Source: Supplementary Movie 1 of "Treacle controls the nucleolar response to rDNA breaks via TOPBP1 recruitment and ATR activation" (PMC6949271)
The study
The authors cut the ribosomal DNA (rDNA) repeats of cultured human cells and test which DNA damage signalling proteins act in the response of the nucleoli, the nuclear compartments where ribosomal RNA is made.

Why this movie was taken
It is part of the basic description of the response to rDNA breaks in live cells, without inhibitors or gene depletion. It shows a U2OS (human osteosarcoma) cell stably expressing low levels of GFP-tagged Treacle, a nucleolar phosphoprotein (green). The cell was transfected with mRNA for I-Ppo1, an endonuclease that cuts a sequence in the 28S part of each rDNA repeat and a few sites elsewhere in the genome. Green is overlaid on a grey transmitted-light image (the methods say phase contrast). Single panel, widefield microscope, 63x objective, one image every 3 min. The clock at top right gives time after I-Ppo1 mRNA transfection in hh:mm, from 00:00 to 02:27. Scale bar 10 µm. Movies were aligned to compensate for cell movement.

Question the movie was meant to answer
Do the distribution of GFP-Treacle and the appearance of the nucleoli change over time after I-Ppo1 transfection, and if so how and when?

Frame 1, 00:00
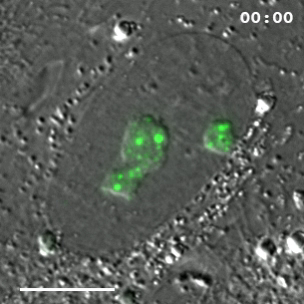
The nucleoli of this U2OS cell look like working ribosome factories, as expected at transfection, because the I-Ppo1 mRNA must still enter the cell, be translated and the enzyme imported before it can cut. The smooth nucleus, ringed by granular cytoplasm, holds a large two-lobed nucleolus about 10 µm long and a smaller one about 4 µm across near the nuclear edge. Both have irregular outlines.

GFP-Treacle fills many small foci of unequal size inside each nucleolus, over a weaker diffuse signal, and is almost absent from the nucleoplasm. From other work, Treacle is a protein of the fibrillar centres (PMC13183679), where it binds RNA polymerase I and UBF on rDNA; rRNA is transcribed at their border with the dense fibrillar component, and the surrounding granular component assembles ribosomal subunits. The many scattered foci therefore probably mark rDNA units spread through the nucleolar interior, and the brightest may be clusters of repeats. Treacle reports these sites, not transcription itself.

The experiment will cut those repeats. Treacle is also known to recruit NBS1 to damaged rDNA, and silencing of polymerase I after I-Ppo1 cutting depends on both ATM and ATR signalling (PMC11466457). In other cells, silenced rDNA retracts to the nucleolar surface as caps. The test is whether these interior foci merge and move outward, and whether the nucleoli round up.

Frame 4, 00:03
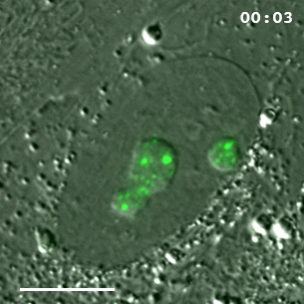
The state of the rDNA three minutes after transfection cannot be read here. The image under this clock is the one shown again at 00:27: the GFP-Treacle foci, both nucleolar outlines and even the moving cytoplasmic granules match, and the granules fit the neighbours of 00:27 rather than those of 00:00. It therefore reports the nucleoli at about 27 minutes, and nothing about the first minutes.

What it cannot do is show an early response or exclude one. Three minutes is probably too short for transfected mRNA to be taken up, translated and its product imported, so no I-Ppo1 cutting is expected, but that is an argument from timing and not something seen. The less angular small nucleolus and lower lobe, and the haze over nucleus and cytoplasm, should not be read as changes within three minutes.

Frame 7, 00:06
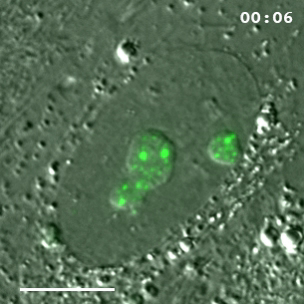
The rDNA at six minutes is not shown either. The image under this clock is the one shown again at 00:15, with the same GFP-Treacle foci, the same nucleolar outlines and the same cytoplasmic granules, and those granules fit the frames around 00:15 best. The nucleolar arrangement it holds, many weak foci between four bright ones, belongs to a quarter of an hour after transfection.

No conclusion about nucleolar shape or granule traffic between 00:03 and 00:06 is possible, because neither image comes from that interval. The true starting state of this cell rests on 00:00 alone. I-Ppo1 is probably still being translated, and cutting itself would be invisible here until the nucleolus reorganises.

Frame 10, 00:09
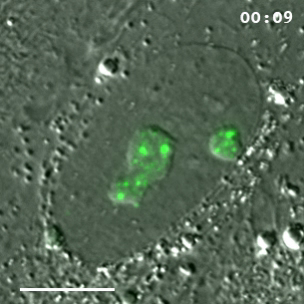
The nucleoli still keep the arrangement of active rDNA, and no break response is visible nine minutes after transfection; 00:00 is the only earlier image that can be compared. The four brightest GFP-Treacle foci, two in the upper lobe of the large nucleolus, one in its lower lobe and one in the small nucleolus, hold the same relative places as at 00:00. The weaker ones remain spread through the interior of both nucleoli rather than draining into the bright ones or collecting at the surface. In the small nucleolus, the brightest focus and its neighbour at the edge form one short bar, as they already did at 00:00.

The outlines are equally unchanged: the upper lobe is angular, and the lower lobe ends in the same blunt edge, now with a Treacle focus at its corner. Liquid-like bodies left to relax would be expected to round up, so something, probably the active repeats and their transcripts, holds this shape. A weak haze has risen over nucleus and cytoplasm alike since 00:00, which is a general background and not Treacle leaving the nucleoli. Active I-Ppo1 is probably still scarce, although early cuts cannot be excluded.

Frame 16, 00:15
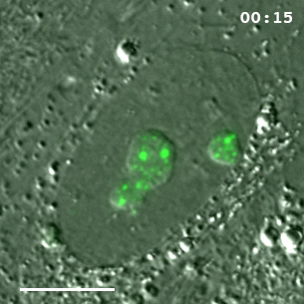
The rDNA still appears arranged for transcription at 15 minutes. The four brightest GFP-Treacle foci keep their places, and many weaker foci remain scattered through both nucleoli, with no sustained merging or collection into surface caps. In the small nucleolus, the bar noted at 00:09 again looks like a bright focus with a thinner extension to the corner, which favours tilt or refocusing over fusion.

Nucleolar shape changes more than the rDNA does. The upper lobe has become a smoother oval, and the lower lobe has lost its blunt edge over two frames, leaving a faint Treacle focus trailing at its tip. Surface tension may be drawing the liquid-like nucleolar body in while tethered rDNA lags behind, but a focus change could look similar. The small nucleolus keeps its flat side and corner, so this is not a general rounding. Without any change in the Treacle foci, it is weak evidence for silencing. I-Ppo1 may be starting to accumulate, but cutting cannot be read from these frames.

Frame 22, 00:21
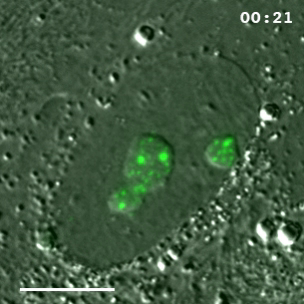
The rDNA still shows no visible rearrangement at 21 minutes, and both nucleoli keep the pattern of active repeats. The four brightest GFP-Treacle foci stay in place, and weaker foci, about twenty in all in the large nucleolus, remain spread through the interior rather than draining into them or moving to the surface.

The foci at the neck between the two lobes now lie close enough to look like one short cluster. They were already neighbours, so local jostling or a small focus shift is as likely as merging. The faint focus trailing from the lower lobe has dimmed to a smear, either drawn in or out of focus, while the small nucleolus keeps its flat side and corner. The relaxation suggested at 00:15 has therefore not become general rounding.

Cutting may nevertheless have begun. In another cell of this study, filmed after the same transfection, the break sensor NBS1 gathers in the nucleoli from about 18-21 minutes, while they are still irregular. If this cell keeps similar time, break signalling is starting now, and the visible reorganisation lags behind it; no break marker is present here to show that.

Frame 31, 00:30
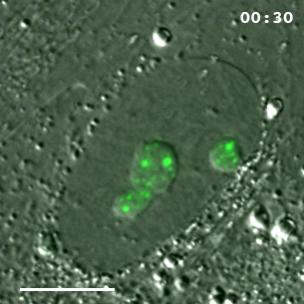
The rDNA keeps its working arrangement at 30 minutes, and no coarsening is established. The four brightest GFP-Treacle foci hold their places inside the nucleoli, and none has moved into a surface cap. Around the neck of the large nucleolus the weaker foci look a little fewer and more distinct, about 17 foci in all against about 20 in the earlier frames, and the bright bar of the small nucleolus looks slightly more compact. That drop is no larger than the variation between single frames, and the small nucleolus keeps about as many foci as before, so a small focus shift explains it as well as neighbouring repeats drawing together.

The nucleolar bodies have not rounded up: the large one remains two-lobed and about 10 µm long, and the small one keeps its corner beside the brightest focus. If some repeats are already cut, as timing in another cell suggests, the damage has not yet changed the architecture that transcription maintains. Cytoplasmic granules continue to rearrange along the nuclear border, so general cell activity looks unaffected.

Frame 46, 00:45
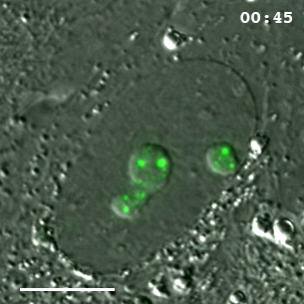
The nucleoli now begin to reorganise as expected if cut rDNA repeats are being silenced. From about 00:39 the upper lobe draws into a smooth, nearly circular body joined to the lower lobe by a narrower neck, and by 00:45 the small nucleolus has lost most of its flat side and corner. Unlike the brief smoothing at 00:15, this builds over several frames and affects both nucleoli. Active rDNA and its nascent transcripts probably help hold a nucleolus in an irregular shape; as transcription falls, surface tension can round it up.

GFP-Treacle is also coarsening. Weak foci thin out inside the upper lobe, leaving its two bright foci standing out, and the separate foci of the large nucleolus fall from 16-17 at 00:30-00:36 to about 13 at 00:42-00:45. In the small nucleolus they fall from eight or nine to about four, while one on the side facing the nuclear edge brightens into a distinct second focus. Neighbouring repeats are probably merging, though sharper focus may contribute. No surface caps have formed, and the neck and lower lobe still hold several foci.

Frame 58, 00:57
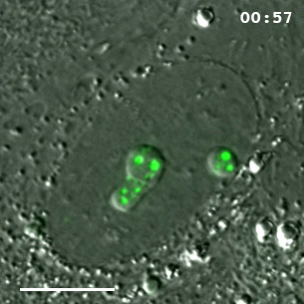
The nucleoli continue to reorganise as expected if cut repeats are falling silent, and persistence over four more frames makes a focus shift less likely. In the small nucleolus, the main GFP-Treacle focus and the one facing the nuclear edge enlarge gradually while the weaker foci dwindle, and its outline becomes almost circular by 00:57. The two upper-lobe foci also grow. With little Treacle in the nucleoplasm to draw on, they are probably gaining it from within the nucleolus, as neighbouring rDNA units coalesce or Treacle redistributes.

The lower lobe lags in coarsening: it still holds three or four separate foci, with fainter ones in the neck. Its ragged end has been drawn into a smooth finger, and the whole nucleolus has shortened slightly. The neck has not kept narrowing, so the narrowing at 00:45 was not a step towards splitting. The enlarged foci near the rim still lie within the nucleolar outline, so caps have not yet formed.

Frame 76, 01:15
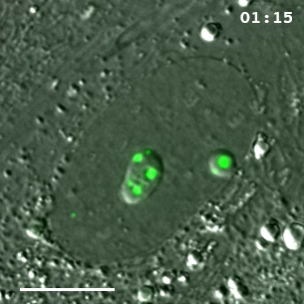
The silenced-looking nucleoli now coarsen quickly, and GFP-Treacle foci visibly merge. In the small nucleolus, the centres of the two main foci close from about 1.3 µm apart at 00:57 to 0.8 µm at 01:06, and they are a single large focus by 01:09, which rounds up and stays single through 01:15. That persistence argues against overlap caused by tilt. Rounding within minutes suggests liquid-like behaviour, with neighbouring rDNA repeats probably pulled together as transcription falls; a weaker patch remains at the opposite rim.

The lower lobe of the large nucleolus catches up: its separate foci reduce to one large and one smaller focus by 01:15. The neck fills out and the body shortens from nearly 9 µm to under 7 µm, ending as a smooth oval, so surface tension is now probably shaping the whole nucleolus. One upper-lobe focus, with a small satellite beside it, sits at the rim, perhaps an early step towards a cap, but most Treacle remains inside the outline.

A tiny Treacle focus away from the nucleoli, faint but present in earlier frames, becomes roughly three times stronger between 00:57 and 01:15. The rise runs over several frames and accompanies the coarsening, so Treacle is probably gathering there, perhaps on a small separate rDNA cluster or another cut site; a better focus could add to it.

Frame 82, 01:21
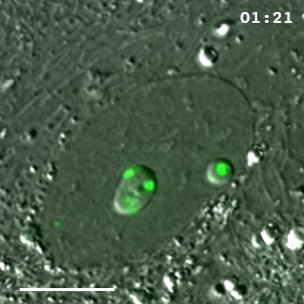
The large nucleolus keeps rounding, and its rDNA clusters now move toward the surface, as expected as silenced repeats begin to form caps. Little changes by 01:18. At 01:21 the GFP-Treacle focus on the side facing the small nucleolus, previously set in from the rim, lies almost against it, while its partner on the opposite side of the former upper lobe sits at the outline and bulges slightly. The nucleolar body is shorter and broader, with the old two-lobed shape nearly gone.

The merged focus in the lower lobe, compact at 01:18, is replaced by a broad, patchy glow. Dispersal would reverse the merging trend. More likely the focus has moved above or below the focal plane, either toward the upper or lower nucleolar surface or because the nucleolus tilted; the apparent outward shift of the focus facing the small nucleolus could share that tilt. Later frames must separate these.

The small nucleolus keeps its single large focus, still inside the outline, so caps are not established everywhere. The tiny separate focus dips at 01:18 and partly recovers by 01:21. Focus therefore affects its brightness from frame to frame, but it remains stronger than at any time before 01:00, which focus alone explains less well.

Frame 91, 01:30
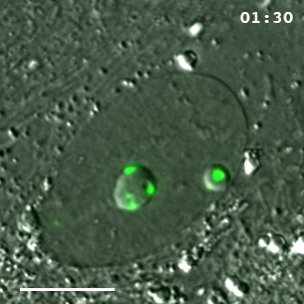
The rDNA of the large nucleolus now gathers at its surface, the arrangement expected when cut repeats are silenced and segregate into caps. The GFP-Treacle focus facing the small nucleolus reaches the rim by 01:24 and stays there, and by 01:30 it and its partner on the opposite side are flattened along the outline. The broad glow in the former lower lobe condenses into a focus on the rim with a weaker arm pointing inward, so it had not dispersed for good. A fourth, much fainter Treacle patch appears on the rim between this cluster and the upper one from 01:27, perhaps a minor rDNA cluster. Tilt alone would not easily keep separate clusters at the edge over several frames, which weakens the caution at 01:21. The nucleolus rounds up to about 5-5.5 µm, roughly half its starting length, with an interior now poor in Treacle foci.

The small nucleolus is spherical. Its merged focus still appears inside the outline, though a cap on the upper or lower surface would look the same in widefield. The weaker patch persists at the opposite rim, sharpening briefly at 01:24, so not all its Treacle has joined the main cluster.

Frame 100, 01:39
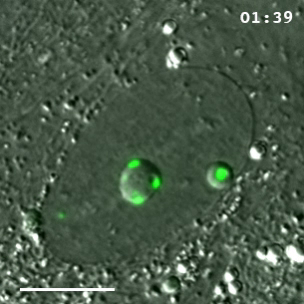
The large nucleolus now settles into the segregated state expected of silenced rDNA, with three bright GFP-Treacle caps on its surface and a fainter fourth patch on the rim between two of them. The small satellite beside the upper cap is no longer separate from 01:33, probably joined to it. The cluster in the former lower lobe spreads along the rim, while its inward arm shrinks to a small inner focus that is still there at 01:39. The rest of the interior is almost free of foci. The body becomes nearly circular while its size stays about the same, so shortening has largely ended.

The bright caps stay apart although they share one surface. In other work, caps are treated as individual nucleolar organiser regions, each from one chromosome (PMC11466457), so tethering to flanking chromatin probably prevents their fusion. Caps are also thought to expose breaks to repair factors in the nucleoplasm, which this movie cannot show.

In the small nucleolus, the weaker rim patch fades from 01:33, having either joined the main focus or begun to leave the focal plane. That focus still appears inside the outline, so a cap there remains unproven. The tiny separate focus persists.

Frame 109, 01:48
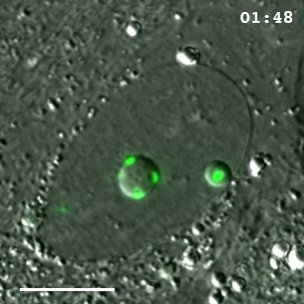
The large nucleolus now holds its segregated state, so its rDNA probably has little further to reorganise while the breaks and silencing last. The three bright GFP-Treacle caps and the fainter rim patch keep their order around a nearly circular body of stable size and stay separate. The cap facing the small nucleolus thins and dims into a crescent along the rim at 01:48, as a cluster spreading over a liquid-like surface would, though a slight turn or focus shift could do the same.

The cap in the former lower lobe keeps its small inner focus. This may be a cap seen obliquely or a last cluster not yet joined to it.

In the small nucleolus, the single focus shifts by a few tenths of a micrometre between 01:45 and 01:48, from just above the middle to just below it, without touching the outline. That fits a cap on the upper or lower surface of a slightly rotating body, but an internal focus remains possible. The tiny separate focus persists, dimmer.

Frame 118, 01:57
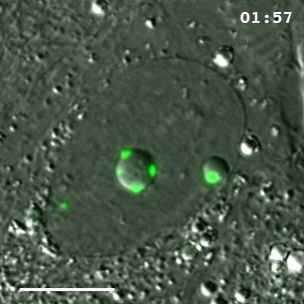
The small nucleolus now shows its rDNA at the surface too, so both nucleoli appear to have segregated as expected of silenced repeats. Its single GFP-Treacle cluster moves from near the middle to the rim between 01:48 and 01:51, about 0.7 µm, then stays there through 01:57. The caps of the large nucleolus keep their places meanwhile, so a tilt of the whole nucleus is unlikely. Either the small body rolled and brought a cap from its upper or lower surface into side view, or an internal cluster reached the surface; the fast step, after the drift seen at 01:48, makes rolling somewhat likelier.

In the large nucleolus, the inner focus beside the former lower-lobe cap is gone from 01:54, probably joined to it, and that cap now points slightly outward. The cap facing the small nucleolus is a thick oval again, so the spreading suggested at 01:48 was probably just a changed viewing angle. The tiny separate focus brightens again, without moving toward either nucleolus.

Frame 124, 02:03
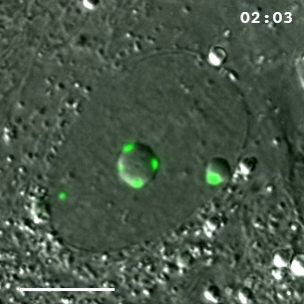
Both nucleoli hold their segregated state at 02:03, and the case for a true cap on the small one strengthens. Its GFP-Treacle cluster stays at the rim and broadens to follow the curved outline, ending more sharply against the nucleolar body, as silenced rDNA seated on a liquid-like nucleolus should. A little further rolling into side view could also contribute.

The three main caps of the large nucleolus stay separate, and the one in the former lower lobe loses the outward point noted at 01:57, so that was transient. The fainter Treacle patch on the rim between that cap and the upper one, seen since 01:27, persists through all three frames and has become more distinct. So long a stay at one place on the rim makes a minor rDNA cluster more likely than a passing out-of-focus signal, though it may be a cap lying mostly off the focal plane.

The small nucleolus and the tiny separate focus turn together by about four degrees around the large nucleolus. The nucleus probably rotates as a unit, with the tiny focus anchored in chromatin rather than drifting freely.

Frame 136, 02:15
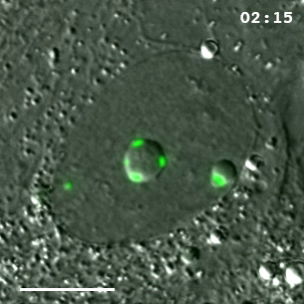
Both nucleoli keep their segregated state, but the large one shows that a cap can still slide along the surface. Between 02:03 and 02:15 the small nucleolus, the tiny separate focus and two of the large nucleolus's GFP-Treacle caps, the upper one and the one facing the small nucleolus, turn together by about four to six degrees, supporting rotation of the whole nucleus. The cap from the former lower lobe goes further: it creeps steadily along the rim, about 0.6 µm beyond that rotation, toward the fainter rim patch, without touching it. A liquid-like nucleolar surface would allow such sliding, probably within limits set by the cap's chromatin tether, though a slight tilt could contribute.

In the small nucleolus, a paler crescent appears from 02:09 between the bright cluster and the outline, so the cap is probably seen more obliquely; the close fit to the rim at 02:03 partly reflected viewing angle. Stable body sizes and the absence of foci returning to the interior give no sign of recovery.

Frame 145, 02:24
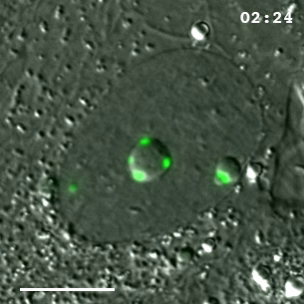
Both nucleoli stay segregated at 02:24, but the large one now turns within the nucleus. Its three bright GFP-Treacle caps and the fainter rim patch rotate together by about 7 degrees since 02:15, in steps of 1-3 degrees per frame, while the small nucleolus and the tiny separate focus do not follow. The cap from the former lower lobe keeps its distance from the patch, so its independent sliding has stopped. At the surface this turn is only about 0.3 µm, which flexible chromatin tethers could probably allow. The patch persists as a distinct spot, supporting a minor fourth rDNA cap.

In the small nucleolus, the bright Treacle cluster becomes a bar meeting the nucleolar body along a sharp edge, with a paler, widening bulge outside it. This may be a thick cap with less Treacle in its outer part, or a cap seen obliquely.

The stable, rounded bodies and absence of returning interior foci still give no sign that rDNA transcription has resumed.

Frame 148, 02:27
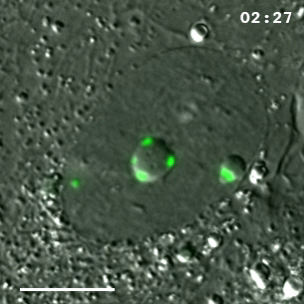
Both nucleoli end the movie segregated, with GFP-Treacle in rounded, surface caps, as expected of cut rDNA that has been silenced. The large nucleolus keeps its three bright caps and the fainter rim patch in the same order. Its turn slows to at most a few degrees, within measurement error, so no new reorganisation is visible.

In the small nucleolus, the bright Treacle cluster thickens outward from a bar to a wedge, leaving only a thin pale fringe. The widening bulge at 02:24 was therefore probably the same cap seen at another angle, not a lasting Treacle-poor layer. The cap still meets the nucleolar body along a straight, sharp edge, which fits two immiscible, liquid-like phases. The tiny separate focus persists.

Overall, lasting rounding begins around 00:39-00:45, foci merge by 01:09, and caps appear from about 01:24 in the large nucleolus and 01:51 in the small one, with no reversal by 02:27. Silencing itself remains inferred, because neither breaks nor transcription are reported here.

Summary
Active rDNA and its transcripts probably help keep nucleoli irregular, with transcription units spread through the interior; GFP-Treacle reports those rDNA-associated sites. For about the first 36 minutes both nucleoli kept irregular outlines and scattered Treacle foci. The images under 00:03 and 00:06 repeat those of 00:27 and 00:15, so the earliest state rests on 00:00 and 00:09. I-Ppo1 was presumably being made and imported, but cutting may have started well before the shape changed: in another cell of this study, NBS1 gathers in the nucleoli from about 18-21 minutes. Lasting rounding and coarsening began around 00:39-00:45. Foci then enlarged and weaker ones dwindled; in the small nucleolus the two main foci closed from 00:57 and were one by 01:09. The large nucleolus shortened from about 10 µm to a sphere-like body of 5-5.5 µm by 01:30. Its Treacle clusters moved to the rim from about 01:21-01:24, forming three bright caps by 01:39, plus a fainter rim patch seen from 01:27. The small nucleolus showed a rim cluster from 01:51. Both stayed segregated until 02:27, with only cap sliding and nucleolar turning. In other work, silencing of polymerase I by ATM and ATR signalling drives such segregation (PMC11466457), carrying breaks to the surface, where repair factors probably reach them.

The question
Yes, both change, and the movie shows this clearly for one cell. Treacle goes from many interior foci (00:00, 00:21) to a few large ones (01:15), then to surface caps (01:57, 02:27), while irregular nucleoli become smooth and round. Separate foci in the large nucleolus fall from about 20 in the first 24 minutes to 13 at 00:45 and five or six from 01:15. Change starts around 00:39-00:45, accelerates from 01:00 and is largely complete by 01:39 in the large nucleolus and 01:51 in the small one. The exact time the small nucleolus gained its cap is uncertain, because in widefield a cap above or below the focal plane looks internal. Nucleolar Treacle signal also fades gradually from the start to roughly half, probably bleaching, though loss is not excluded. Cutting and silencing are not reported, and no uncut cell is shown, so the cause is only partly addressed. Rounding may also vary: in the NBS1 cell the largest nucleolus is still elongated at 02:27.

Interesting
1. A tiny Treacle focus outside the nucleoli is faint in the early frames, strengthens from 01:00 as the nucleoli coarsen, and is roughly seven times brighter after 01:57. Treacle is probably gathering at a small or inactive rDNA array, or at another cut site. Its presence and lasting rise are clear; single-frame dips are probably focus, and some of the rise may be too. Test with rDNA and UBF labelling, γH2AX staining and z-stacks.

2. Foci fuse inside the small nucleolus, yet caps on the large one stay separate for about an hour, even when one slides about 0.7 µm along the rim. Each cap may hold one chromosome's repeats, tethered by flanking chromatin. Separation is clear; the cause is a guess. Test with chromosome-specific probes beside rDNA, and cap tracking in three dimensions.

3. The projected area of the large nucleolus falls to about half, from nearly 40 to about 20 µm². A flattened body may have rounded up at constant volume, or lost material as new rRNA stopped arriving. The decrease is clear, but volume is unknown. Test with confocal volumes of a granular component marker, rRNA labelling, and catalytically dead I-Ppo1.

